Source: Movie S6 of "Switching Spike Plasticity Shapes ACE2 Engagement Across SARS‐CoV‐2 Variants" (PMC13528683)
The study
The authors use high-speed atomic force microscopy (HS-AFM) to film purified, prefusion-stabilised spike trimers (ancestral Wuhan-1 and nine variants), and separately measure binding to the receptor ACE2 by force spectroscopy.

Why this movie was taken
It is one of twelve raw recordings (Movies S1-S12), apparently one per spike preparation. The file does not name its variant; if the order follows the paper's list, it is Gamma, peak 2 (the slower-eluting size-exclusion fraction), but this is unsure. No cells are filmed: the protein lies on mica in buffer at room temperature. There is no fluorescence; the dark-to-orange/yellow scale is presumably AFM height. Analysed trimers lie with the stalk up and their three receptor-binding domains (RBDs) touching the mica. Coloured dots are manual tracking marks: red, green and cyan presumably mark the three RBD tips, and dark blue the spike centre; they are absent in the last frame. Single panel, 80 x 80 nm, about 0.16 s per frame; printed clock 0.00 to 104.64 (seconds). The scale bar is unlabelled.

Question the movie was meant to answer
How, if at all, do the three RBDs move relative to the spike centre over time, and how far from it do they lie?

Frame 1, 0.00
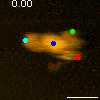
The system is a single SARS-CoV-2 spike trimer, the protein that attaches the virus to a cell and fuses the two membranes. In each protomer, S1 carries a receptor-binding domain (RBD) on flexible linkers, while S2 forms the central fusion core and stalk. On a virion, an RBD lying "down" hides its ACE2-binding surface and one swinging "up" exposes it; ACE2 binding then helps S1 detach and S2 refold. Here the stabilising changes should block that refolding, and no receptor is mentioned, so any movement would be the trimer's own thermal flexibility, modified by mica and the scanning tip. The recording probes how far and how freely each RBD moves about the centre.

At the start the trimer is already splayed and asymmetric. Its tallest region lies around the marked centre, probably core and stalk, with one long arm opposite two closer-set ones. Taking the field as 80 nm, the marked tips lie roughly 22, 18 and 23 nm out, well beyond the head radius in cryo-EM structures (about 6–8 nm). That suggests S1 has opened and spread on the mica, although tip broadening and marks set at the outer edges would exaggerate it. Streaks along the arms could reflect motion during the scan or tip drag; one frame cannot separate these.

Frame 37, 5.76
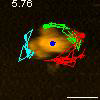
The three RBDs are sweeping around a nearly fixed core, so the S1 arms behave as flexible tethers: the marked centre ends within about 1 nm of its start while the tips travel many nanometres. One of the two closer-set RBDs first wavered locally, then moved around the head by roughly 80°, and a distinct lobe follows its mark. Its partner wandered the other way, then, late in the interval, crossed into the sector the first had left. The opposite arm turned less but stretched to about 28 nm at 4.5 s, with a lobe at its mark, before drawing back. Net turns are unequal, so rigid rotation alone cannot explain them, though some whole-trimer turning may contribute.

The marks now lie about 15, 25 and 20 nm out, so the net change is more angular than radial, despite that brief stretch. Weak, shifting contacts with mica probably let thermal motion reposition each domain. Tip pushing remains possible, and the 25 nm mark sits beyond clearly resolved protein, making that excursion, and even that domain's identity, less certain.

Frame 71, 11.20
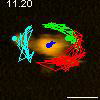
The two neighbouring RBDs reverse their earlier excursions, so S1 flexes back and forth rather than opening stepwise. The domain that had crossed sectors leaves by about 6.1 s and points beneath the core at 7.0 s, crosses again at 7.7 s, then returns within 0.7 s, and a lobe appears beneath the core at its mark. Its partner wavers over the head until it swings back by roughly 80° between 9.6 and 9.9 s. The partner returns only once the sector is vacated, which may mean crowding keeps the two apart, but a tracking swap could mimic part of it.

The opposite RBD sweeps from one side of its sector to the other, then lies about 28 nm out with only faint material linking it to the head. This probably reflects a stretched linker or transient mica contact, though tip drag could contribute. The core shifts about 3 nm, mostly late, and the faint neighbouring patch shifts nearly as far the same way, so some of this is probably sample drift. Recovery of the opening layout argues against irreversible unfolding and fits thermal motion on weak contacts.

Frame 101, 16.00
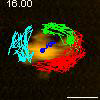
The RBD that had swung back beside its neighbour now makes its second trip around the head. Such a return visit suggests repeated sampling of a few loosely favoured mica contacts rather than progressive opening. It stays near its earlier site until about 13.4 s, then turns roughly 60° by 15.4 s, and a dim lobe appears between its mark and the core. Its neighbour ranges widely: at 12.8–13.1 s it points beneath the core and toward the opposite RBD, with a lobe at its mark, but by 15.4 s it lies toward the vacated sector, which weakly supports crowding.

The opposite RBD first stretches further, to about 31 nm at 12.5 s, where a nearly separate lobe sits at its mark, then lies about 18 nm out by 14.7 s as it sweeps across its sector. The long extension was therefore reversible, as expected of a flexible, still-attached linker. Part of the shortening comes from the core, which creeps about 6 nm, partly toward this domain. The faint neighbouring patch shifts by nearly the same amount in the same direction, so the core's creep is probably shared sample drift rather than sliding, unless the patch belongs to the same complex.

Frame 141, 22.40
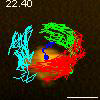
The three RBDs keep changing places around the core. The opposite domain swings roughly 40° toward beneath the core by 19.2 s, mostly after 18.6 s, and reaches about 30 nm at 19.8 s with a rounded lobe at its mark; by 21.4 s it is back in its sector about 22 nm out. This was a brief excursion, not a lasting opening, and such long reaches can be real protein. At 19.2 s one of the paired domains also reaches about 25 nm, again with a clear lobe beside its mark. By 22.4 s that domain lies beneath the core, about 18 nm out, and its partner has entered the sector it left. This handover fits crowding, but a label swap is possible and the first domain's mark now overlaps the faint neighbouring patch.

The core shifts another 6 nm or so, largely by 20.5 s, and the patch moves almost equally. Shared sample drift remains the likelier cause, unless the patch is attached to the trimer. RBD positions relative to the centre should largely survive such drift.

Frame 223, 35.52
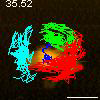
The trimer returns to its three-armed layout and keeps wandering within it. At 23.4 s the opposite domain stretches to about 28 nm, and at 23.7 s the paired domain that had been beneath the core does the same in its side sector, each with protein at its mark. By 24.6 s the handover of the paired domains has undone itself, with the partner above the core again. The partner then roams toward the opposite domain, where a lobe comes and goes, while that domain mostly re-treads the middle of its sector. This pattern suggests loosely favoured positions, probably set by linker length, neighbours and weak mica contacts.

By 35.5 s the first domain's mark lies about 29 nm out again, but tracks hide the protein there, so a linker stretch, tip pushing and mark error are all possible.

The core dips a few nanometres by 28.8 s and recovers, so the earlier drift has mostly stopped. The faint patch stayed when the RBD left, so it is not that domain. Newer tracks nearer the old centre largely follow the core's shift, not RBD closure.

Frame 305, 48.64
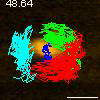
The trimer keeps its splayed arrangement while its arms sample old positions, which favours fluctuation about a stable open layout over progressive opening. At 36.2–36.5 s the partner RBD makes a brief trip across its neighbour's sector, its mark reaching about 26 nm from the core, and at 40.3 s it visits the same spot once more. Two short visits without lasting residence are what a transient, repeatable mica contact would give. Scan-line streaks nearby at 35.5 and 37.8 s leave tip dragging possible, and a label swap could also explain the visits. At 41.0 s the opposite RBD briefly closes to about 15 nm from the centre, with a lobe beside its mark. The neighbouring RBD meanwhile fills in paths beneath the core, mostly by 44 s.

From about 42 s the core creeps roughly 7 nm back toward its starting position, and the body of the trimer moves with it, leaving bare mica beneath. The opposite RBD's newer marks spread the same way, so much of its apparent travel is probably whole-trimer motion. The faint patch disappeared by 42 s, perhaps by desorbing or passing beneath the tracks, so drift and sliding can no longer be separated.

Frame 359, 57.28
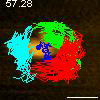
The partner RBD now reaches repeatedly round the head toward the opposite domain, so this gap in the three-armed layout is also open to it. Its mark lies there at 49.9, 52.5 and 54.4 s, about 15–17 nm from the centre, each time with a lobe running from the core. The lobe is absent at 51.5 s, flickers on and off between 52.5 and 53.4 s, persists with changing strength from 53.8 s and has faded again by 57.3 s. Matching lobe and mark make this more convincing than the earlier trip across the neighbour's sector, and switching within 0.3 s suggests a weak mica contact. The neighbouring RBD meanwhile spreads its marks into the side the partner had favoured, again fitting crowding, although a label swap or coordinated turning remains possible.

The core ends about 6 nm nearer the opposite RBD's sector; the tall body was already displaced at 51.5 s, before its mark caught up. That RBD stretches to about 29 nm from the core at 52.5 s, with separate protein at its mark. The new ground it covers partly reflects the core's shift, but the reach itself matches its earlier extensions, so it is a real, brief stretch rather than further opening.

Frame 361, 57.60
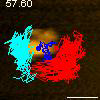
The trimer keeps its splayed form with only a small redistribution of S1, since the large change is in the annotation: all of the partner RBD's accumulated marks vanish together. That says nothing about the domain detaching or closing. The bare-looking region shows protein where those marks lay, a broad, lower lobe joined to the tall core and reaching roughly 16 nm from its mark, probably the partner's S1 or part of it. Beyond it, the outer sites of the partner's tracks are bare mica, confirming that they recorded past visits rather than a standing spread of protein.

The gap toward the opposite RBD, dark at 57.3 s, is now filled by this lobe, so protein has probably swung back there within 0.3 s, fitting the repeated reaches seen earlier. The core mark barely moves; the centre track uncovered toward the neighbouring RBD is the core's position from the first seconds of the movie, so it adds no new wandering. Without marks, the partner's tip can no longer be placed reliably.

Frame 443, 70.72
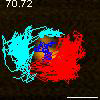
The opposite RBD makes its widest outward loop, to roughly 28 nm from the core at 58.9 s with a lobe at its mark, and reaches out again at 60.8 s. Within about 0.3 s, between 61.1 and 61.4 s, the trimer's body then jumps about 8 nm away from that RBD's sector, and the tall protein moves with its mark, so this is whole-trimer sliding or drift rather than S1 opening.

The lobe above the core fades at 62.1–62.4 s, as a mobile S1 domain would if it lost a weak mica contact. A lobe reappears at 62.7 s, nearer the opposite RBD's sector and with that RBD's mark at its edge, and both move step by step over the head by 64.6 s, turning about 40°. The mark then stays on that lobe, about 17 nm out, sweeping back and forth. This joint, gradual movement favours the opposite RBD having swung round the head into the partner's old sector. The mark could still have been reassigned to the partner while tracks hid the vacated sector, since the partner's own marks have not returned. By 70.7 s the lobe has narrowed and a gap has opened toward the neighbouring RBD, so S1 is still moving within this sector.

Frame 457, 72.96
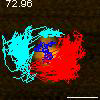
The trimer stays splayed and nearly in place while its visible height redistributes toward the neighbouring RBD. The part of the core facing the opposite RBD's old sector is tallest at about 71.7 s and lower by 73.0 s, while protein on the neighbour's side rises, mostly between 71.7 and 72.0 s, and partly refills the gap left at 70.7 s. That gap was therefore a short-lived rearrangement, not lasting separation of S1. The core marks extend only about 1 nm that way, so a slight tilt or shift of the body is likely, although an S1 segment folding back against it, or tip pushing, could look the same.

The lobe above the core persists and spreads a little toward the neighbour, with the disputed mark still confined to its sector. This suggests a comparatively stable mica contact, but does not settle which RBD it is. The neighbour's tip is lost among its own tracks, so its movement cannot be judged.

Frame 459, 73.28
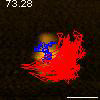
The trimer stays splayed, while the large change is in the annotation: all of the opposite RBD's marks vanish at once, which is not evidence of detachment or closing. Beneath them, its old sector is bare mica almost to the core, so no resolvable arm remains there, although one moving too fast or lying too low could escape detection. The only clear arm outside the neighbour's tracks is the lobe above the core, reaching roughly 18 nm from the lower end of the core tracks.

The empty sector is what a real swing of the opposite RBD round to that lobe would leave. It could instead have folded against the core, or been lost, leaving the lobe to the partner.

Newly uncovered tracks show how far the neighbouring RBD had ranged, beneath the core and well into the opposite sector, matching its reach there with a lobe at 12.8–13.1 s, although some of these marks could be label swaps. The core's height on both sides changes little from 73.0 s.

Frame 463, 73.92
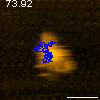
The trimer still has a splayed, mobile S1: when all the neighbouring RBD's marks vanish together (an annotation change, not detachment), they uncover a broad shelf of protein continuous with the core. It ends in a lobe about 17 nm from the lower end of the core tracks, probably this RBD or part of its S1. Most of the outer sites in its tracks are bare mica, so they too recorded past visits.

The lobe above the core persists. Beneath the core, short streaks confined to a few scan lines suggest a domain moving faster than the scan can resolve, though tip dragging could make them too. This could be the unaccounted-for third RBD or a flickering part of the neighbour's, and without tip marks neither can be assigned.

The core rises on the neighbour's side by 73.6 s and falls on the opposite side by 73.9 s. A tilt or small slide of the body is likely, with its tallest part now beside, not under, the marks.

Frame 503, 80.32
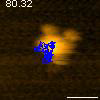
The trimer can now be counted as three-armed again, which argues against the missing RBD having been lost. At 74.9 s separate lobes project above the core, beneath it and on the neighbouring RBD's side, the last about 17 nm from the centre mark. The arm beneath the core is therefore probably the third RBD, though without tip marks its identity is unknown.

The arms differ in mobility. The upper lobe stays put relative to the core, suggesting a firmer mica contact. The lower one shifts from side to side until 78.1 s and leaves that sector by 79.4 s. The side arm merges into a tall, streaked body at 77–79 s, then a distinct lobe reappears nearer the upper arm by 80.3 s, about 17 nm out. S1 may have packed briefly against the core and re-extended, although a tilt or tip pushing could also raise the core.

The core moves about 9 nm, mostly after 77 s. The upper lobe and a faint detached patch follow by roughly 5–7 nm, so shared drift probably explains much of this.

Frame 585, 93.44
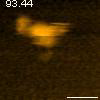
The trimer's three-armed S1 reorganises, and the arm above the core, which I took to be the best anchored, lets go. It lengthens upward at 83.8–84.5 s and within a second has swung roughly 100° into the opposite RBD's old sector, about 19 nm out by 85.4 s, so its mica contact was only temporarily firm. There it sways up and down, stretches to about 23 nm on a narrowed neck at 88.0 s, and swings low as a thin taper reaching about 25 nm at 91.2 s. By 91.5–91.8 s it has merged into a compact body, yet lobes project again by 92.2 s, so this drawing-in was reversible. At 93.4 s the arm is about 17 nm out. The neighbour-side protein keeps splitting, streaking and merging, so it never settles.

A separate lobe beneath the core at 89.0 s is gone 0.3 s later. It could be a fleeting RBD reach, but a passing fragment or tip dragging could explain it.

The core moves about 14 nm, mostly after 87 s, and the faint patch shifts roughly 11–13 nm the same way, again favouring shared drift. The remaining marks have vanished, so arm identities stay unknown, and the abrupt height step between core and lower lobe suggests motion during the scan.

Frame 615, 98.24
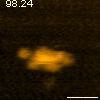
The trimer keeps a splayed, flexible S1, and its arms rearrange within a second while staying attached. By 94.1 s it shows lobes in the opposite RBD's old sector, beneath the core and on the neighbour's side. The first merges into a compact, streaked body at 95.0 s, re-emerges by 95.7 s and rounds up about 16 nm out by 97.3 s. The neighbour-side arm draws out to a slender reach of roughly 24 nm at 96.6 s, then varies between about 19 and 23 nm, as a flexibly tethered domain would, although tip dragging could contribute. A separate streak about 30 nm out at 96.0 s may be a stretched arm or a passing fragment.

Four protrusions appear at 96.6 and again at 97.9–98.2 s, so counting three lobes earlier did not securely locate the third RBD; some are probably NTDs or other S1 or core parts.

Within 0.3 s, between 97.9 and 98.2 s, core and faint patch jump together by about 26 nm and the spacing between them hardly changes, so this is most likely a recentred scan rather than spike motion.

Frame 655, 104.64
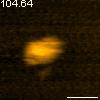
The trimer keeps reshaping its S1 arms within a second, then shows them drawn in or unresolved in its very last frame. By 99.2 s the rounded lobe has left its site, while the arm across the core reaches about 26 nm on a thin neck. By 100.5 s this arm is back to roughly 20 nm, so the reach was reversible, as expected of a linker-tethered domain. A large rounded lobe then lies about 14 nm from the core, possibly the missing arm or two S1 domains together.

At 101.4 s the core becomes taller and streaked, yet four protrusions remain, so inward packing of every arm cannot explain the rise. A tilt, one domain riding up, or tip disturbance could, and the height has largely subsided by 103.7 s.

Two lobes are still present at 104.3 s, and the compact body appears only 0.3 s later. A similar compact body at 95.0 s re-extended within about 0.7 s, so this is probably another brief state in which S1 packs against the core or moves too fast to resolve; one unmarked frame cannot establish RBD closure. Core and faint patch shift together by roughly 6–10 nm, consistent with shared drift.

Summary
The spike trimer holds three S1 arms, each carrying an RBD, on flexible linkers around a central S2 core. With stabilising changes and no receptor mentioned, its motion is probably thermal, modified by mica and the scanning tip. The trimer was already splayed at 0.00 s. Until 57.3 s, its RBDs swept tens of degrees around the core and back, often within 0.3 s, re-treading broad, partly overlapping sectors rather than opening stepwise, with brief stretches to about 28–31 nm. The two closer-set RBDs repeatedly entered sectors the other had left (around 5, 22 and 57 s), unless labels were swapped. The core also wandered; wherever a faint neighbouring patch was visible it largely kept its spacing from the core, so most of this is probably drift, with a scan recentring at 97.9–98.2 s. Tip tracks ended at 57.6, 73.3 and 73.9 s, exposing bare mica at many outer sites, so these sites record visits. Afterwards, anonymous arms kept extending, merging and re-emerging: one held above the core from about 64 s, then swung away in about a second after 84.5 s. Only the last frame, 104.6 s, shows a compact body, which does not establish closure.

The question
The movie answers it partly. The RBDs move independently enough that whole-trimer rotation cannot explain their unequal swings: in the first 24 s no significant correlation appears between their angular steps, though few steps could be compared. The motion is more angular than radial, and reversible. Over that time the measurable marks lay at medians of about 17, 19 and 23 nm from the centre, mostly 13–28 nm, with reaches of about 30 nm at 12.5 and 19.8 s that carry visible protein. Earlier HS-AFM of the Wuhan-1 spike likewise found arc-like RBD motion in three roughly 120° shares with small overlaps, 10–20 nm from the axis (PMC9789309). The first 24 s are the best evidence, before tracks hide the protein; 52.5 s matches marks to lobes, and 57.60 and 73.92 s show the underlying protein. Absolute distances are uncertain because tip broadening and mark placement may inflate them, and RBD identities can be confused. After 73.9 s no RBD can be named. The movie alone cannot compare variants or show whether mobility affects ACE2 binding.

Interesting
1. Neighbouring RBDs seem to trade sectors, perhaps because crowding couples them. Confidence is low, since label swaps mimic this and their angular steps show no clear correlation. Tagging one RBD per trimer with a small binder, tracking blind and testing angular cross-correlation against shuffled tracks would help.

2. The arms reach well beyond cryo-EM positions, where the open RBD's centre of mass lies only about 5 nm from the top of the central helices (PMC9789309), and four protrusions appear at 96.6 and 97.9–98.2 s. Perhaps whole S1 arms spread, with some NTDs visible, rather than RBDs hinging alone. Confidence is moderate for spreading, low for NTDs. NTD-specific Fabs, disulfide-locked RBDs and simulated tip-broadened images could test this.

3. Arms merge into compact bodies at 91.5, 95.0 and 104.6 s; they re-extended within a second after the first two, while the movie ends at the third. S1 might pack reversibly against the core, but tilt, fast motion or tip force could look alike. Confidence is low. Faster line scans, varied force and different surface chemistry would separate these.

